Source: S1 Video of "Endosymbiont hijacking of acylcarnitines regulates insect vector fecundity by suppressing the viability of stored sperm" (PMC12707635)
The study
The authors ask whether infection of the tsetse fly Glossina fuscipes fuscipes (Gff) with the maternally transmitted bacterium Spiroplasma (strain sGff) bears on fly metabolism and on sperm that females store after mating in organs called spermathecae.

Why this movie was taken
It is one of two example recordings for the sperm motility assay; this one is from females without the bacterium (sGff-), the other from infected females. Females were mated with Spiroplasma-free males. Spermathecae were removed into HEPES-buffered saline on a concave slide and teased open with a fine needle, and sperm were allowed to exude for 1 min. Phase contrast, 10x objective, inverted microscope, single panel. No fluorescent marker is described, so the colours report nothing specific. Recorded at 30 frames per second; 91 frames, so about 3 s if all frames are kept. No clock or scale bar. The assay was done 72 h and 14 days after mating; which applies here is not stated. Other objects in the field are not identified.

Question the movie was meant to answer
Do the tails of sperm released from the spermathecae of uninfected females move, and if so how and how fast do they beat?

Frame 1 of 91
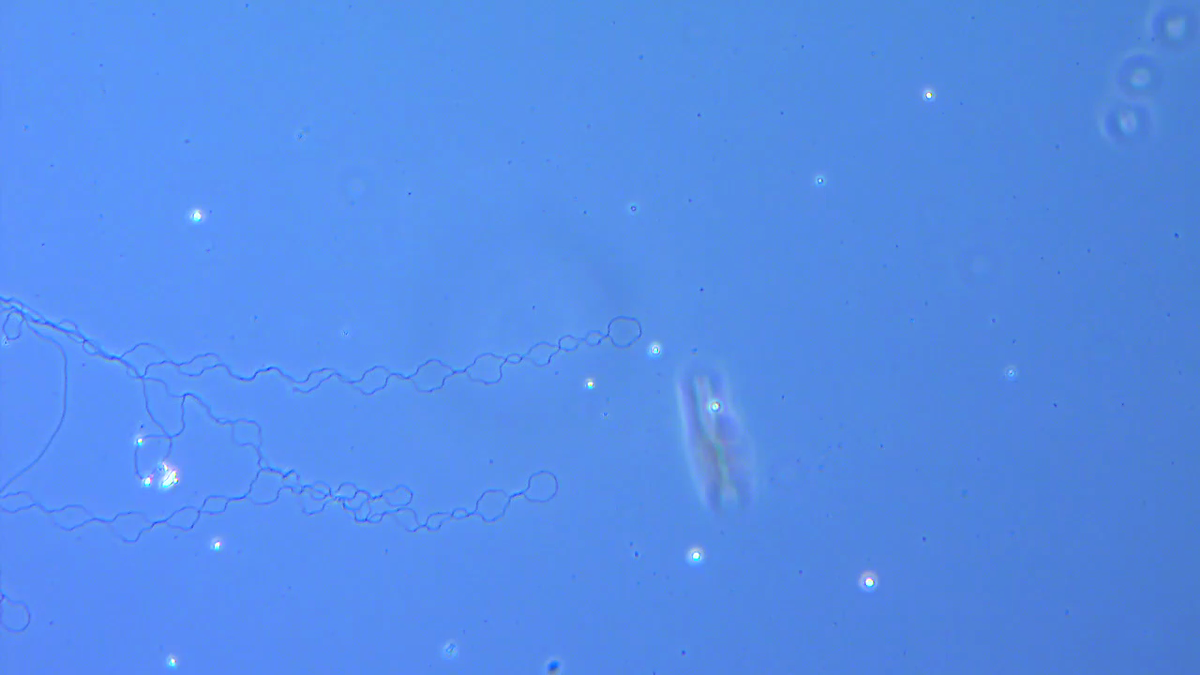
The system is tsetse sperm just freed from the female's storage organs. As in other flies, each sperm should be a very long thread: a slim head, hard to tell from the tail at this magnification, and a flagellum whose dynein motors slide axonemal microtubules past one another, using ATP, to send bending waves along it. A tsetse female often mates only once or a few times and fertilizes one egg at a time, so the spermathecae must keep sperm functional for weeks or months. The assay asks whether tails from females lacking Spiroplasma still beat, and how fast, as a baseline for infected females.

Here several sperm trail out of a bundle at the edge of the field, probably still partly entangled as they were in storage. Their threads carry many short, regular bends, and paired strands cross repeatedly to form chains of small loops. The two long chains each end in a rounded turn, a third, shorter turn lies inside the lower bundle where tails overlap, and a fourth shows at the edge of the field. Each turn suggests that a single flagellum has folded back on itself. In the upper chain one strand also ends beside its partner, as the loose end of a folded tail would, though entwined neighbours could explain some pairs. One stretch instead makes a smooth arc without short waves. The bends fit active beating caught in an instant, but one frame cannot exclude a fixed, coiled shape; only their travel along the tail will show that.

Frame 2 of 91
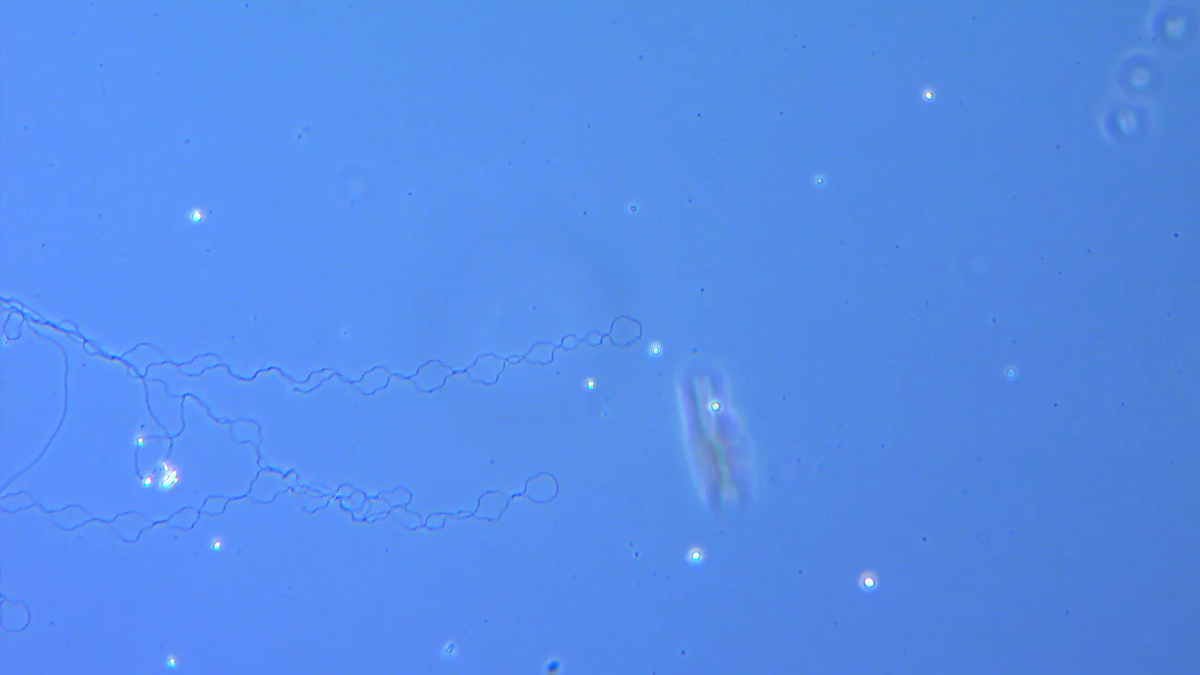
The sperm tails are alive and bending: within one frame interval, about 1/30 s, the flagella redraw their small bends while neighbouring particles stay put, so drift or flow is an unlikely cause. In the lower chain, the last large loop before the rounded turn becomes more angular and the small loop behind it flattens. In the upper chain, the kinks around the end loop shift. This weakens the earlier alternative of a fixed, coiled shape, and probably reflects dynein-driven sliding in the axoneme.

The overall path of each chain, its main crossings and its rounded end hardly move, so the sperm make no visible headway. The tails probably carry short waves along a course held by folding or entanglement with neighbours. The smooth arc shows no clear change, so that stretch may be quiet or under tension. One step cannot give wave direction or beat frequency, since a fast wave could move through much of its cycle between frames.

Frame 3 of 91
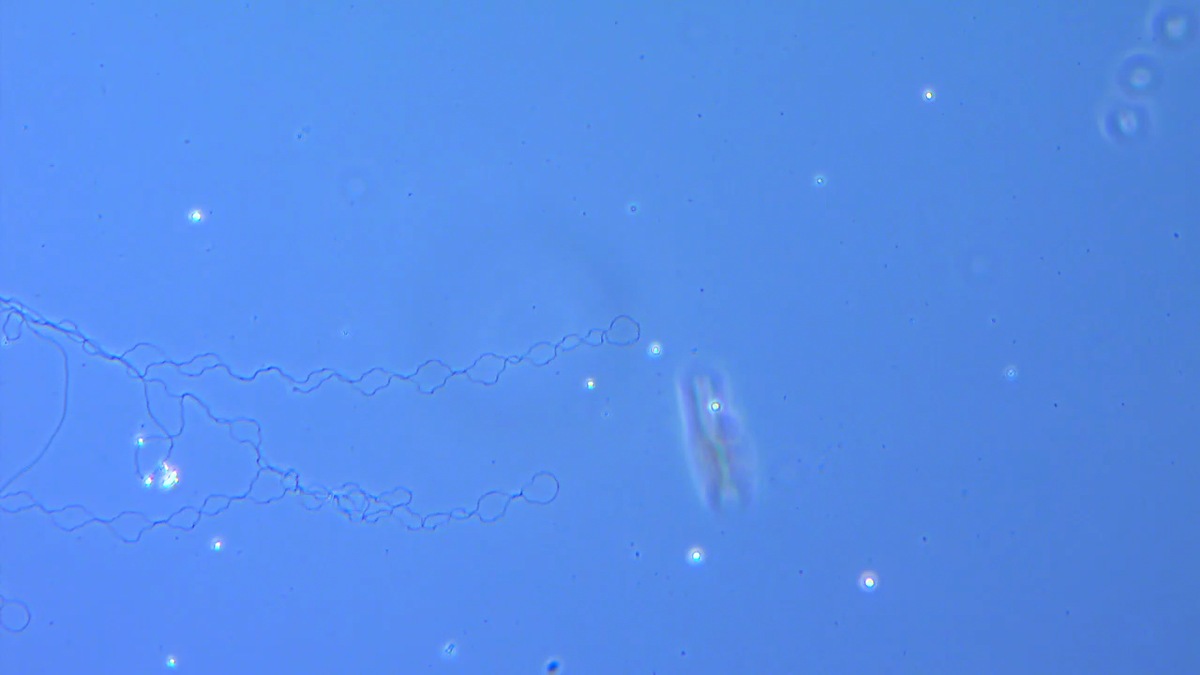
The flagella keep bending in both chains. In the lower bundle, near the base of the stretch where several sperm overlap, one strand opens from a narrow kink into a rounder small loop, and its neighbours' tightly packed loops change outline. Farther out, the last large loop before the lower turn loses the corners it had just gained, and the upper chain's end loop becomes indented on its inner side. The sequence of large loops and crossings stays the same.

This suggests two scales of bending: large bends that barely shift over 1/30 s, and finer ripples on them that change quickly. Mosquito sperm beat with a short, low wave superimposed on a longer, higher one, and other insect sperm have been described similarly [PMC9934393], so these tails may be doing the same; alternatively, the large loops may simply be how folded, entwined tails are held. The crowded strands could also be pushing one another passively, so not every moving stretch need be generating its own bend. Still no sperm advances visibly, and wave direction remains unresolved.

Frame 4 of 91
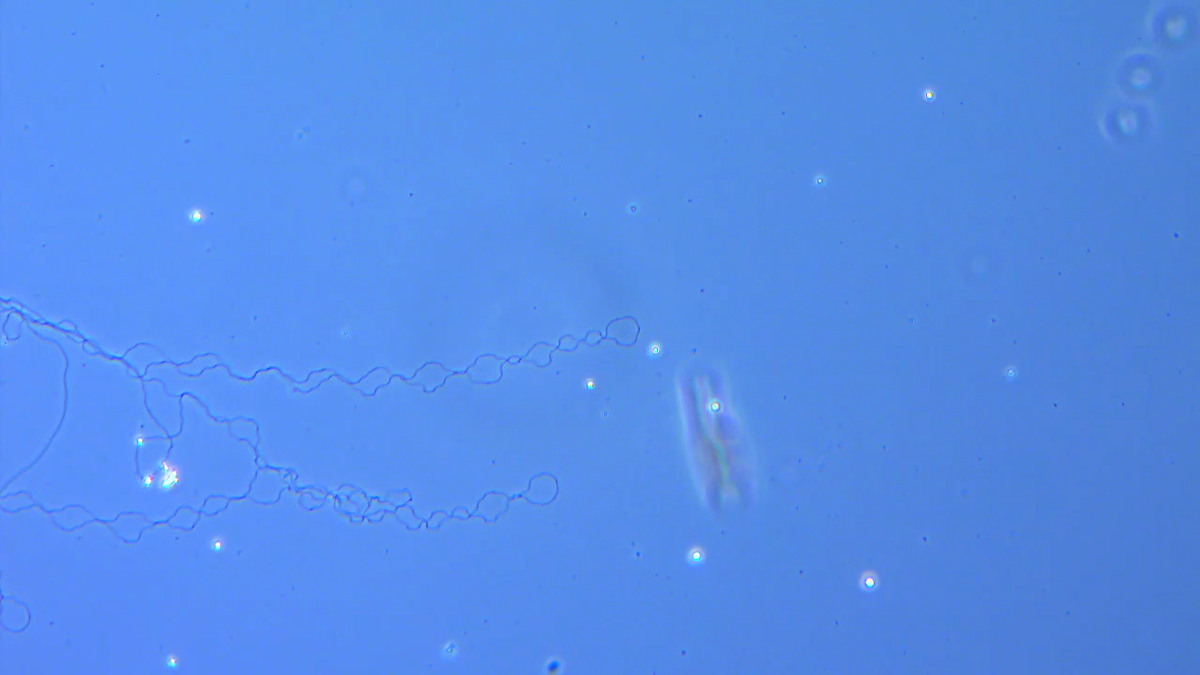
The flagella keep redrawing their finer bends, and now the upper chain shows it as clearly as the lower one. Its end loop goes from nearly round to flatter-sided, and the next larger loops back gain or lose small corners, mostly along their lower strand. The crossings between loops barely move. In the lower chain, a flattened small loop opens taller and the last large loop before the turn gains a step in its edge, while the rounded turn keeps its shape.

Bending in chains lying well apart, including stretches outside the crowded overlap, makes passive pushing by neighbours a poor explanation for all of the movement. Dynein in these tails is probably still working locally, with ATP available. The nearly fixed crossings support fine waves running over a slower or held course, but do not separate those two options. No sperm visibly advances, and successive corners cannot yet be matched confidently enough to give wave direction or frequency.

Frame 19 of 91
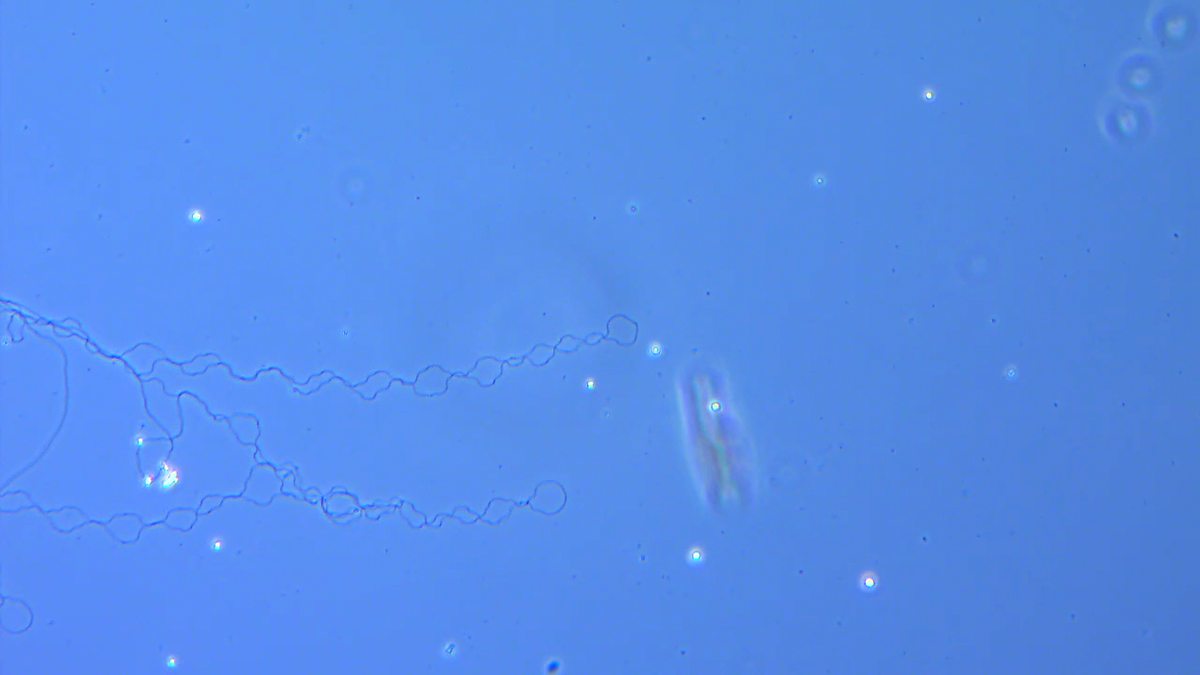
The flagella keep beating half a second later, and the slower change is that overlapping tails in the lower bundle have shifted against one another. Where several loops lay side by side, their strands now gather around one rounder loop, and the small loops beyond it have flattened into a narrower stack. The crossing on the base side of that loop has slid toward the bundle by about a third of a loop width, and the short folded end inside the overlap has drawn back in the same direction. Repeated beating is probably sliding one tail back along its neighbour until their bends nest, though slack being taken up within the tangle could do the same.

The upper chain keeps its large loops and crossings nearly in place while their outlines still change. This favours fine waves running over a slowly changing or held shape, although waves sampled at 30 frames per second could look stationary. The outer folded end of the lower chain has moved slightly outward and sideways, but suspended specks drift a similar distance, so flow may have carried it. The tails inside the overlap move against that drift, so flow alone cannot explain their shift. The smooth arc remains quiet, and beat frequency is still unresolved.

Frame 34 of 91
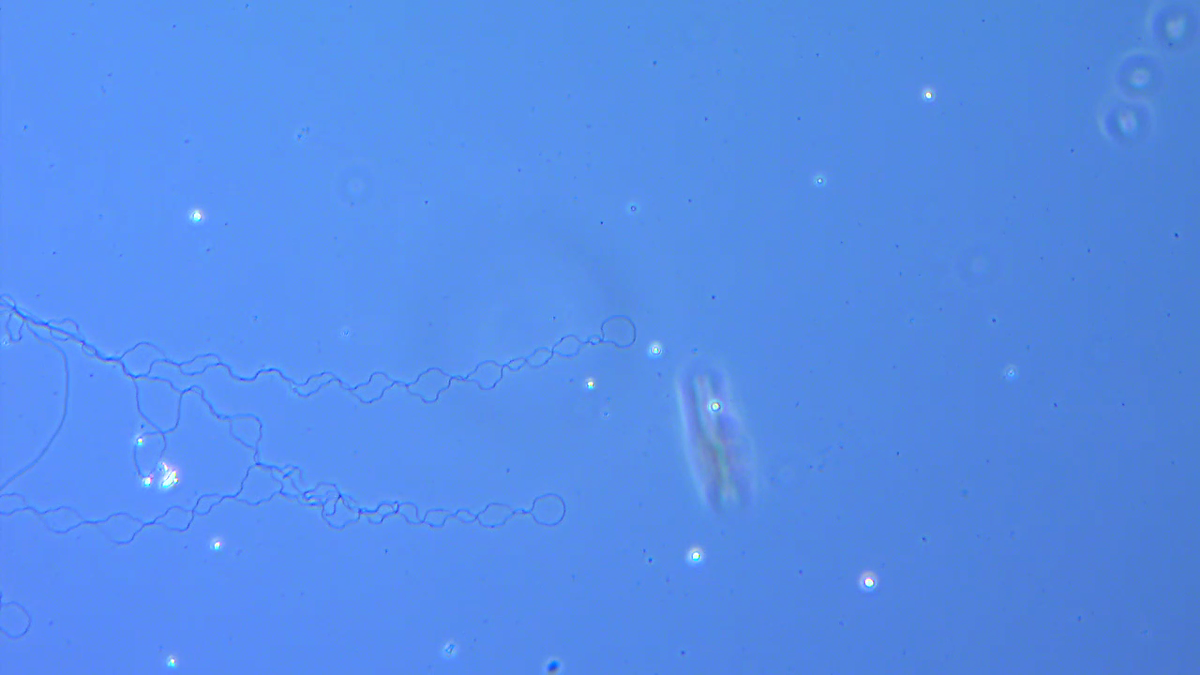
The tails are still beating, and the overlapping sperm in the lower bundle have rearranged again. The single rounder loop where their strands had gathered has separated into offset, partly overlapping loops, and the narrow stack beyond it has reopened into a more even row. The separation has a direction: the crossing on the base side of the gathered strands has slid a further half loop width toward the bundle, while the neighbouring strands stay behind. Nesting was therefore one stage of a slide. Probably one tail is moving back along another, so that bends that had matched go out of register; slack drawn into the bundle would look similar.

The outer folded end of the lower chain has swung sideways without moving outward, while loose specks drift mainly outward. Flow alone explains this poorly; bending or tension changes farther back in the bundle probably contribute. The upper chain's crossings remain nearly fixed although its end loop changes shape, and the smooth arc stays quiet. About a second of sustained bending without net advance fits motile flagella held by folding or entanglement, so lack of headway need not mean weak motors.

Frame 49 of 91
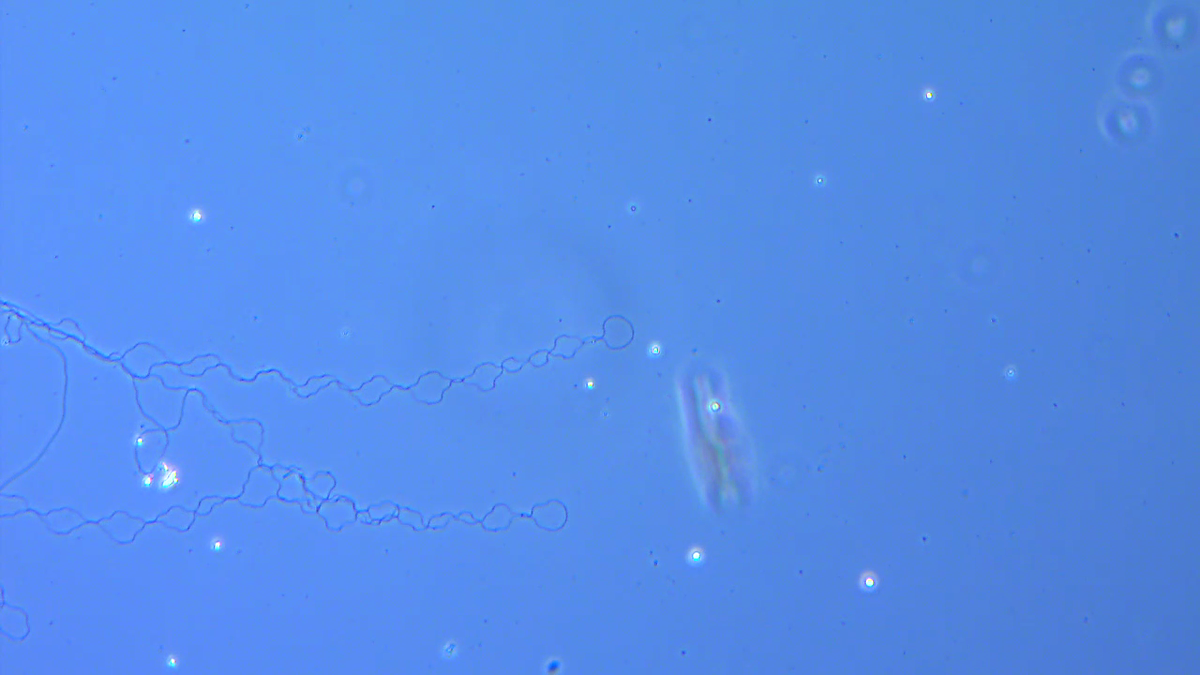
The beating tails have pulled the overlap in the lower bundle into a more open arrangement. At the previous time point the strands were crowded into offset, partly overlapping loops. One group now bulges away from the bundle as a separate rounded loop, and the larger loop below it is clearer. This spacing lasts through several beats, so it is a real rearrangement, probably from neighbouring flagella sliding past one another, although release of a snag would look the same. The slide toward the base has slowed meanwhile.

Fine bends near the folded ends return to similar shapes every three to four frames, an apparent 8 to 9 times per second; farther back in the upper chain the return is slower, about every seven frames. This is the first hint of a beat rate, but 30 frames per second cannot measure beats above 15 per second: a true rate near 21 would look like 9. The upper chain's crossings have barely moved in 1.6 s, and the lower folded end has shifted only slightly. The flagella therefore keep beating without visible slowing or headway, as expected if dynein still has ATP while entanglement or folding holds the tails. The smooth arc stays quiet.

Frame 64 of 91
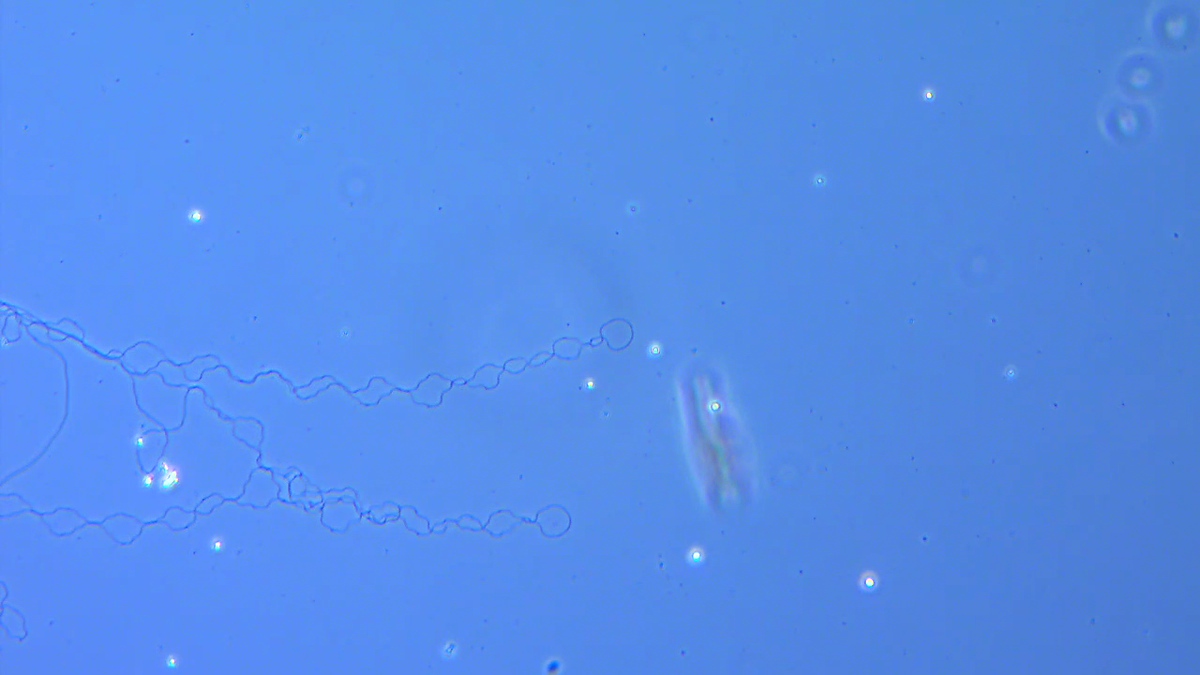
The overlapping tails have resumed their slide toward the bundle's base, and this has drawn the lower overlap together: the rounded loop that had bulged away has moved back by about a third of a loop width and folded in, and its strands now lie against their neighbours, leaving a narrow, elongated loop beside the crossing. This arrangement persists through a full beat cycle, so it is not a momentary phase of the wave. The open state was therefore a passing stage, not the start of untangling. Probably one tail's waves push it along its neighbours, although tension from farther back in the bundle could also draw it in.

The large loop beneath and the chains outside the overlap largely keep their arrangement while fine bends near the folded ends still recur every three to four frames. Thus the apparent rate of 8 to 9 per second has not visibly slowed over another half-second, with the same uncertainty from sampling. The folded ends make almost no headway and the smooth arc stays quiet, so rearrangement is greatest where several tails touch, which favours contact between them as its cause.

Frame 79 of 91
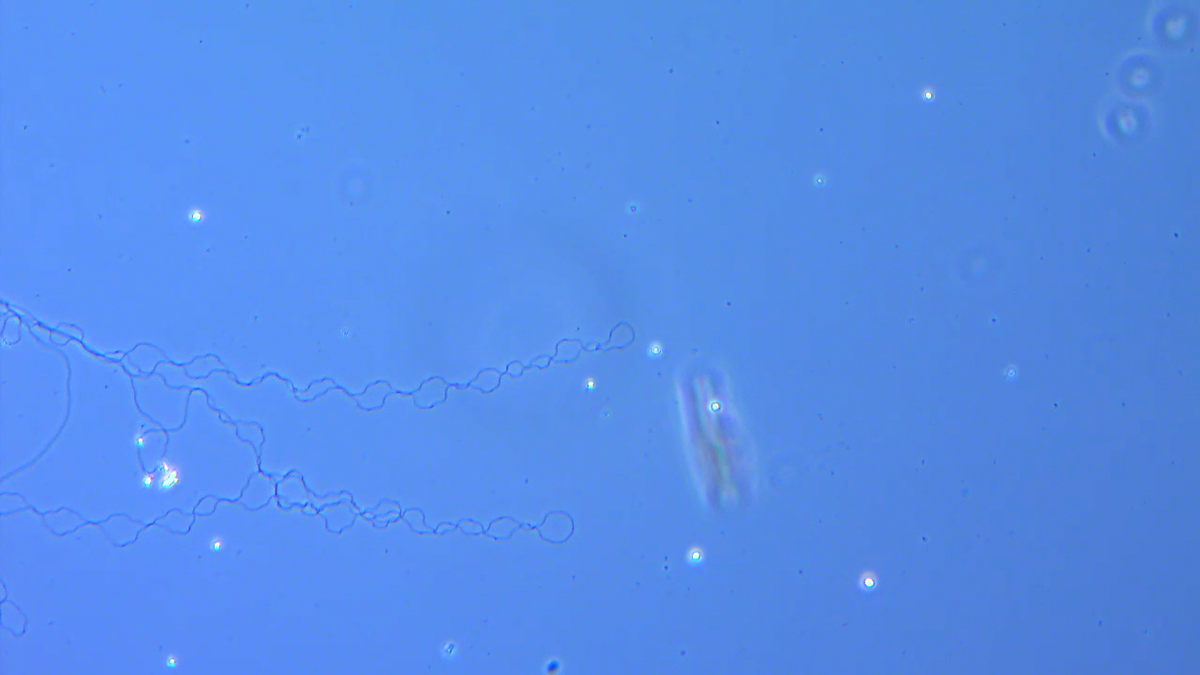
The sliding tails have brought the strands of the lower overlap into closer alignment: where they made a narrow, elongated loop beside the crossing, they now follow the outline of one broad, rounded loop, with a thickened edge where several probably lie side by side. This lasts through a full beat cycle. A similar gathering formed at about 0.6 s and came apart, but it lay more than one loop width farther out. The strands have since moved almost steadily toward the base, so this is probably nesting at a new place, as one tail's bends slip out of register with its neighbour's and fall into register again farther along. Shifting slack could do this without coordination. Sperm of other species can synchronize their beats when close together, but phase cannot be read here.

Outside the overlap, fine bends near the folded ends still recur every three to four frames, the upper chain's crossings stay nearly fixed, and the lower folded end has shifted only slightly. After about 2.6 s, the beat shows no visible slowing, with the same sampling limit on its true rate.

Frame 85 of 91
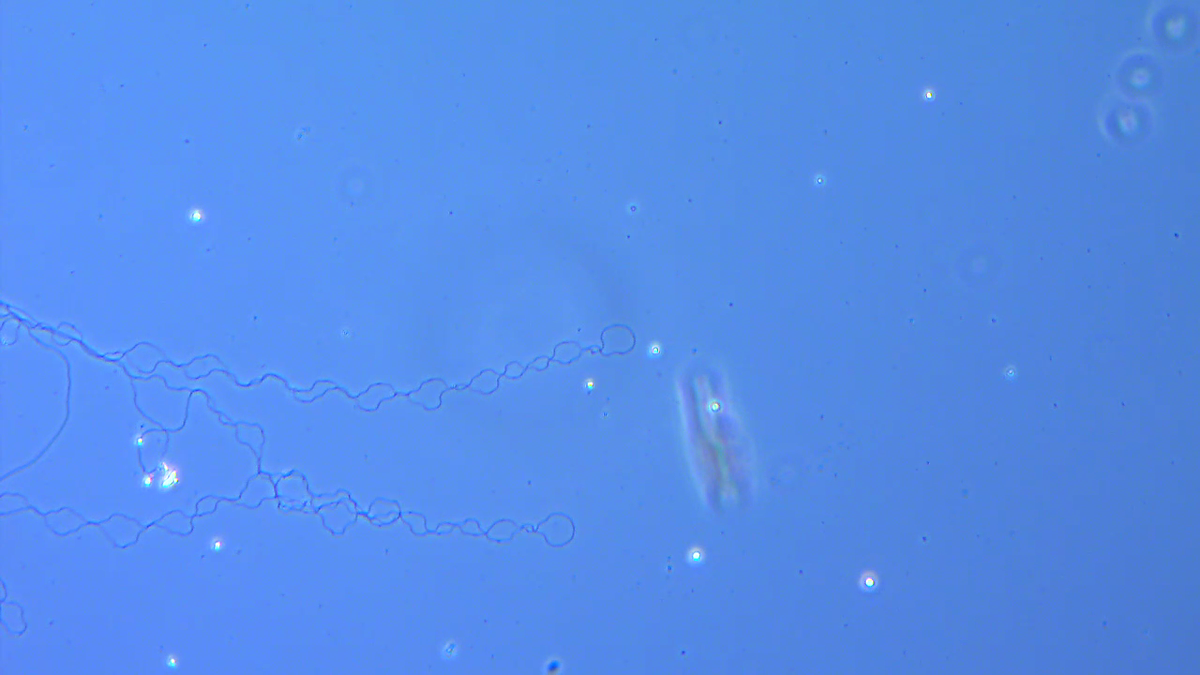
The overlapping tails have stopped sliding: the crossing that had moved steadily toward the bundle now holds its place, and the broad rounded loop beside it stays nested. Below that loop the thickened edge loosens into closely doubled strands, so the neighbours are still bending against one another. Probably the bends have settled into register, or the tail has been pulled taut against the bundle; the frames cannot separate these.

The upper chain's end loop looks much larger than at the previous time point, but this is beat phase. It had been wide just before that moment, pinched to a small teardrop for an instant, and reopened within about two frames. Its far edge hardly advances, so the sperm is not swimming forward and need not have taken more tail into the turn. The smooth, continuous turn fits a single flagellum folded back on itself. Fine bends near the folded ends still recur every three to four frames, with no visible slowing.

